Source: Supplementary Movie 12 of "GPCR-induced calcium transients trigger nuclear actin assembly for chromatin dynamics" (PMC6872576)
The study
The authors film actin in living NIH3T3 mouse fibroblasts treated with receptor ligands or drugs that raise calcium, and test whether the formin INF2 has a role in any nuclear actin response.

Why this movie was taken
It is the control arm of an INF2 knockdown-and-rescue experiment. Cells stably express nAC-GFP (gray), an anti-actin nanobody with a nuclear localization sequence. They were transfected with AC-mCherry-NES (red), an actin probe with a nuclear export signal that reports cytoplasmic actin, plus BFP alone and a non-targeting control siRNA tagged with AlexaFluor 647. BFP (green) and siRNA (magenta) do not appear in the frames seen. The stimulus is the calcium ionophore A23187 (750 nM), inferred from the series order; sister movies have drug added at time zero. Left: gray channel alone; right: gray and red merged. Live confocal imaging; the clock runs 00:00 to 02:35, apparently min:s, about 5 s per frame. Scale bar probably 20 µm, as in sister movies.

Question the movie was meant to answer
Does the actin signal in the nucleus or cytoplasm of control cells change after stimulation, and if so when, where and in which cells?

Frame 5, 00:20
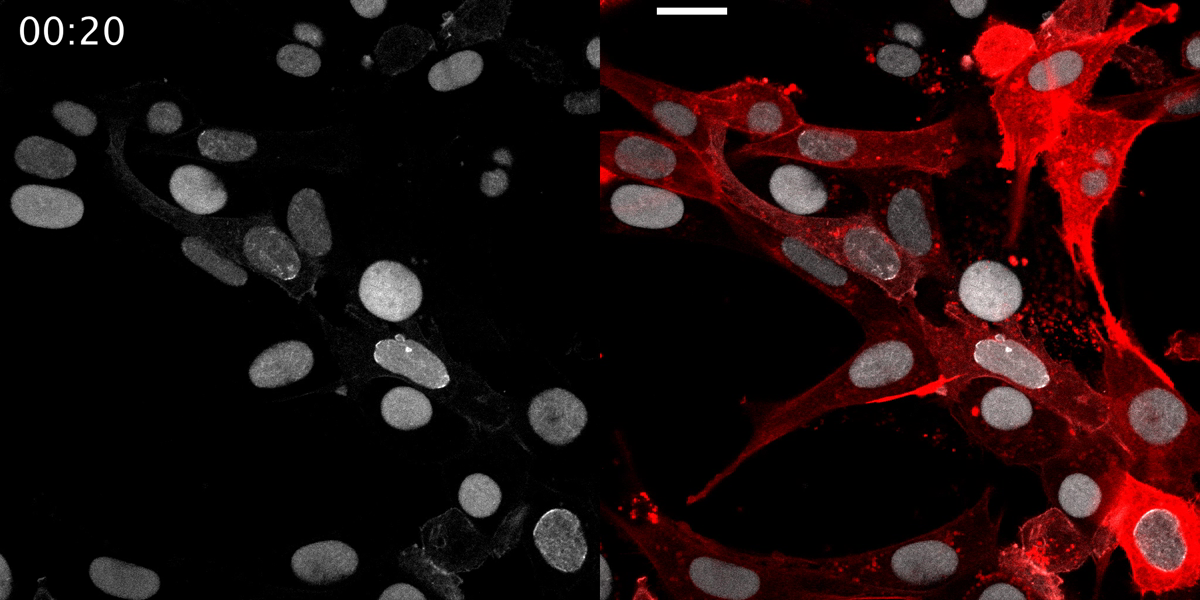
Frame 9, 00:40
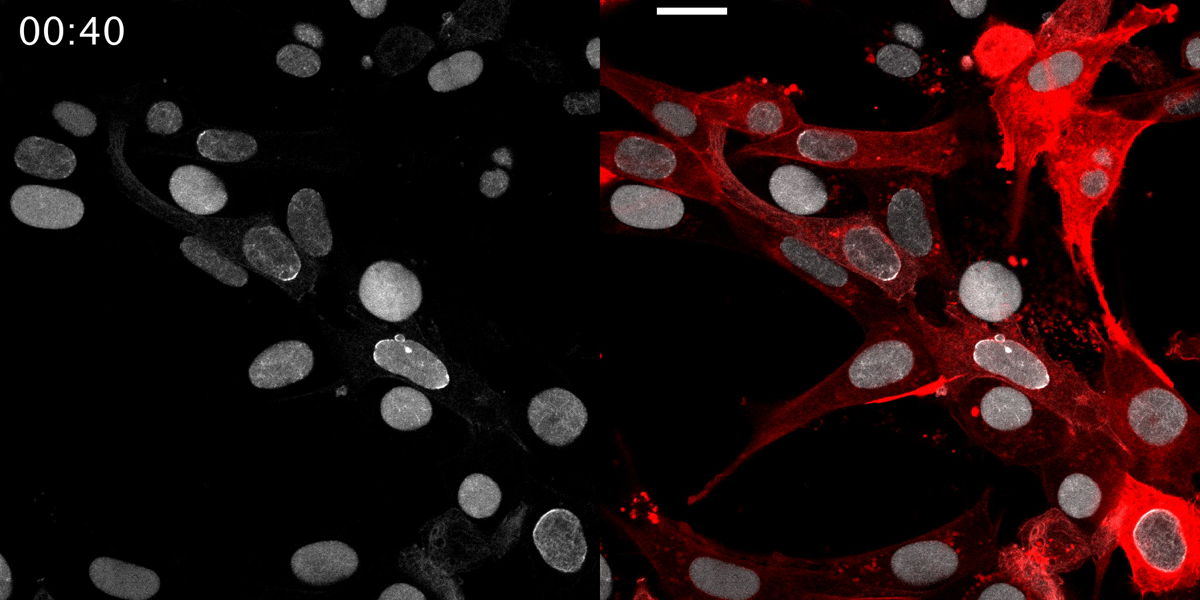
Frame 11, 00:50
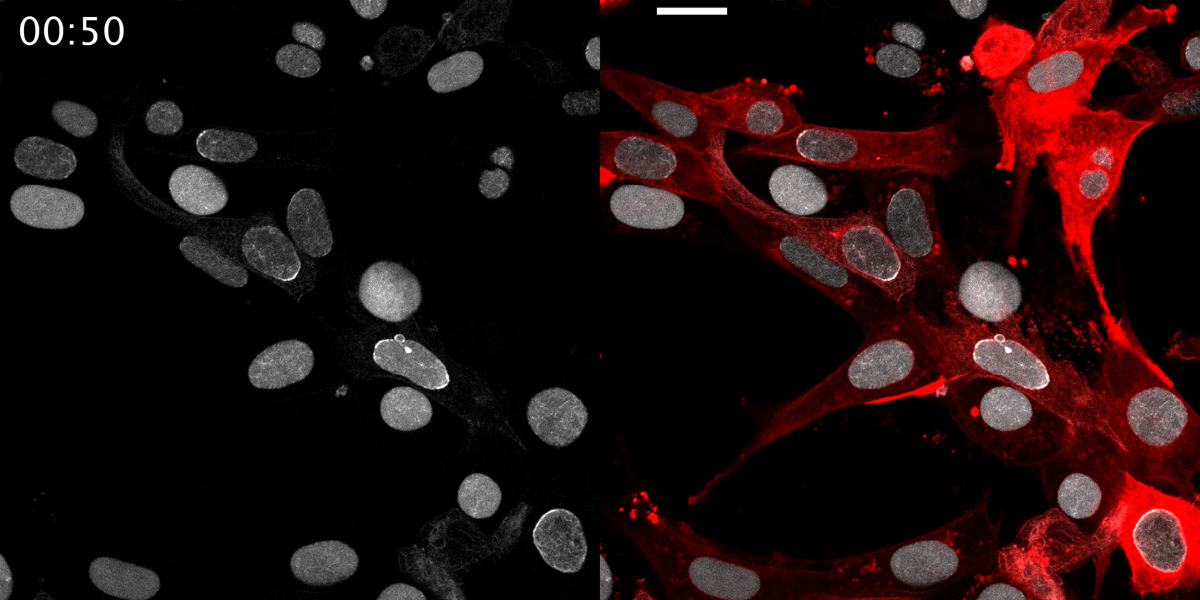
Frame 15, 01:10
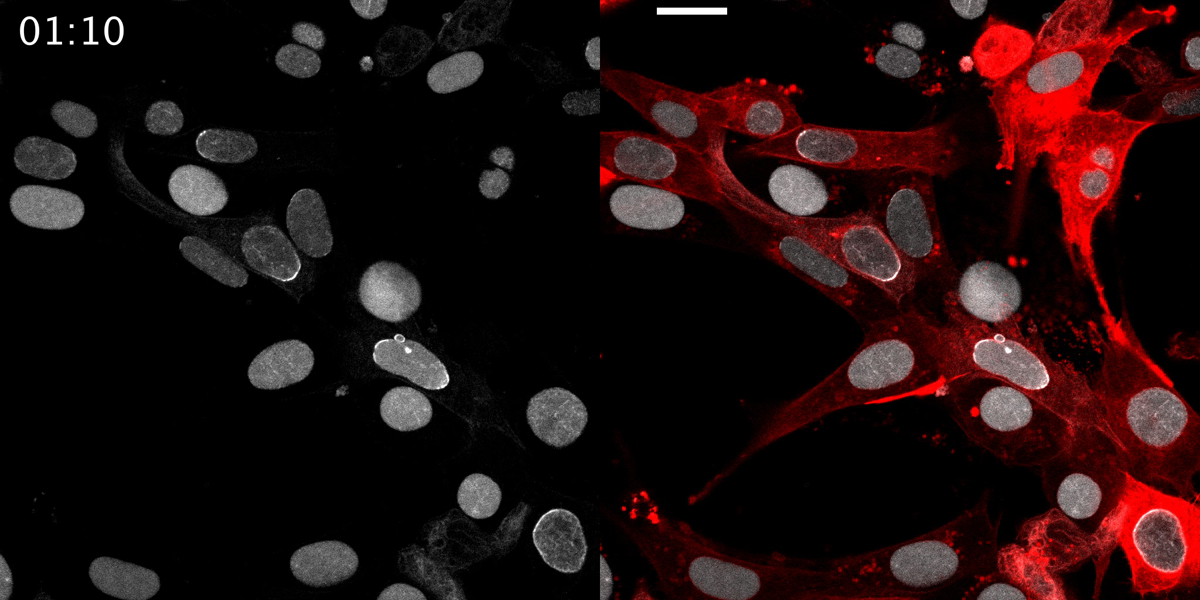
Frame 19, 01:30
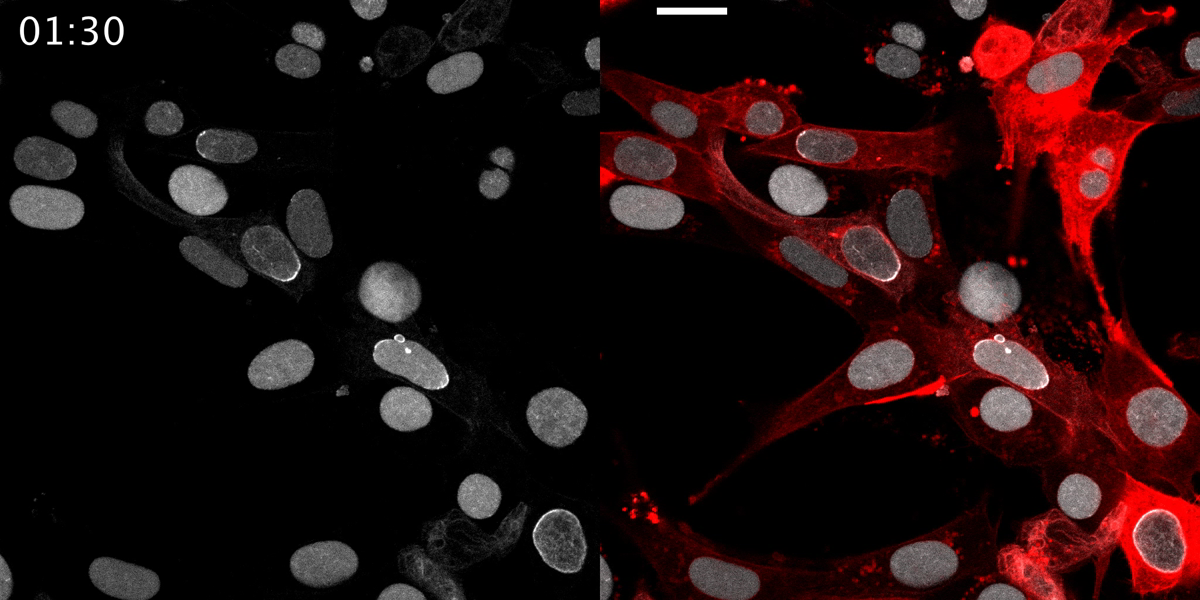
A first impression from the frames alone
A micronucleus-like body goes from hollow actin shell to filled, and outlasts the main nucleus's rim. In the frames, nAC-GFP forms a ring around this body from about 00:20. From about 01:50 the ring fills in, and the body is bright throughout at 02:30-02:35, when its parent nucleus has lost nearly all of its rim. Both share one cytoplasm, so the calcium stimulus should be similar; the difference would then lie in the envelope, in depolymerising factors or in actin and probe export. Known: micronuclei often have defective lamina, pores and import. Inference: filaments might be nucleated at its envelope and then be trapped, collapse inward or escape disassembly. If general, calcium signals could load micronuclei or blebs with stable actin and affect their rupture. This is one body, of unproven identity.

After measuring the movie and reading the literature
One nucleus-side body gains actin probe after calcium
In one fibroblast given a calcium-raising drug, a roughly 3-micrometre body on the nucleus first showed a shell of nuclear actin probe, then filled in and ended about 1.7 times brighter in the imaged plane, while its parent nucleus lost most of its own actin rim.

This rests on one body in one cell, and none of five sister movies repeats it. The tests that would settle it (z-stack, DNA and lamin labels, an inert nuclear probe) do not exist for this cell, so cause is untested.

When calcium rises in these fibroblasts, actin assembles briefly at the inner face of the nuclear envelope. One cell carries a round body, about 3 um across, against its elongated nucleus. Does it respond differently from its parent?

The observation holds, with a correction. The body does not start hollow. In the first three frames it is evenly filled with nuclear actin probe, more brightly than the nucleus. Then its core falls to about half while a ring appears, with the parent's rim. From about 1:10 the core climbs, and by 2:35 it exceeds its starting value (215 versus 177). Signal summed over the exposed part of the body rises 70%; the parent ends within a few percent of its start and keeps 29% of its rim gain. Two other nuclei keep over 90% of their rims, so persistence is not special to the body; the net gain is.

Focus is the main worry. A domed neighbour, used as a depth gauge, shows filled, hollow and overfilled states at similar depth. But the body's outline contracts about 20% while filling, so a local roll or flattening cannot be excluded.

The likeliest account is ordinary cell biology in a small container. The body holds a nuclear-targeted probe beforehand and partly excludes the cytoplasmic one, so it behaves as a sealed, nucleus-like compartment. Envelope filaments may draw in probe and actin; with much surface and little volume, import would change its content more than the nucleus's; when filaments fall apart, the probe fills the lumen. That is inference. Nearby cytoplasmic probe shows no net depletion, and defective import, known for many micronuclei, predicts the opposite. Stable polymer filling the lumen would look the same at this resolution.

A thin line joins the body's base to a bright spot inside the nucleus, perhaps an actin bundle or envelope fold.

In sister movies, a bud in Movie 14 gains an actin arc and keeps it without filling; a bud in Movie 8 on a weakly responding nucleus does nothing.

The paper shows the body only as a dot in a still. Searches found calcium-triggered nuclear actin, and actin effects on micronucleus formation, but not this response in a micronucleus. It merits a targeted test, not a claim.

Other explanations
1. Local focus or shape change (body rolls, flattens or rises so a shell cap enters the plane), about 25%. For: outline shrinks from 78 to 62 px as it fills; slow drift in frames 5-32; at 3 um the body is only a few axial resolution lengths deep. Against: z gauge gives filled (frame 3), hollow (5-9) and overfilled (30-32) at similar depth; parent area varies only about 6% overall. Local movement of this body alone is not excluded.
2. Actin polymer growing or collapsing inward and resisting disassembly (first reader's reading), about 20%. For: core rises to the end, edge still bright. Against: nearly uniform by frame 32, no filaments resolvable at 11 px; nucleoplasm refills at the same time by probe release.
3. Bleb open to the nucleus, about 7%. For: attached, thin line at its base. Against: a shared lumen should equalise, but the core ends at 1.5x nucleoplasm unless the probe is bound.
4. Vesicle, debris or display artefact, about 3%. A ringed debris-like body in Movie 8 (240,493) is ringed from frame 1 and stays near constant.

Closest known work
Nearest opened: PMC6872576 (source): same stimulus, probe and envelope-initiated transient actin, in main nuclei. What is left as new is only the time course in a small nucleus-like body, n=1.
PMC11549082 (opened, searched passages): SUN2 and INF2 drive calcium-triggered nuclear actin that disassembles in 2-4 min; no passage found on micronuclei or blebs.
PMC9907832 (opened, searched passages): Arp2/3 loss generates micronuclei; actin acts on their formation, not inside them after calcium.
PMC8080619 (opened, searched passages): review of micronucleus rupture; pores and import defective on lagging chromosomes, which would predict less import, not the gain seen.
PMC7028370 (abstract only): F-actin shell ruptures the oocyte envelope; different cell, Arp2/3-driven.
PMC12727941 (abstract only): nuclear F-actin in ferroptosis with the same kind of probe; no micronuclei in the abstract.

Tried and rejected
First crop missed the body, corrected in a check. First segmentation failed because opening kept the body with the nucleus; replaced by drift-corrected windows. Some rim-index values are missing where nuclei merged, and two half-maximum areas in a check (frames 15, 17) are leaks and were ignored. Red loss in the body (48 to 28) was not used, since adding grey to red clips. Paired small nuclei at (495,180) were examined: dim then recovering, no rim, no overfill. Bleaching is rejected because the signal rises. The automatic search for small bodies missed faint buds found by eye in Movie 8, so absence of repeats is weak evidence. A simulation of a shell moving through focus was not run.

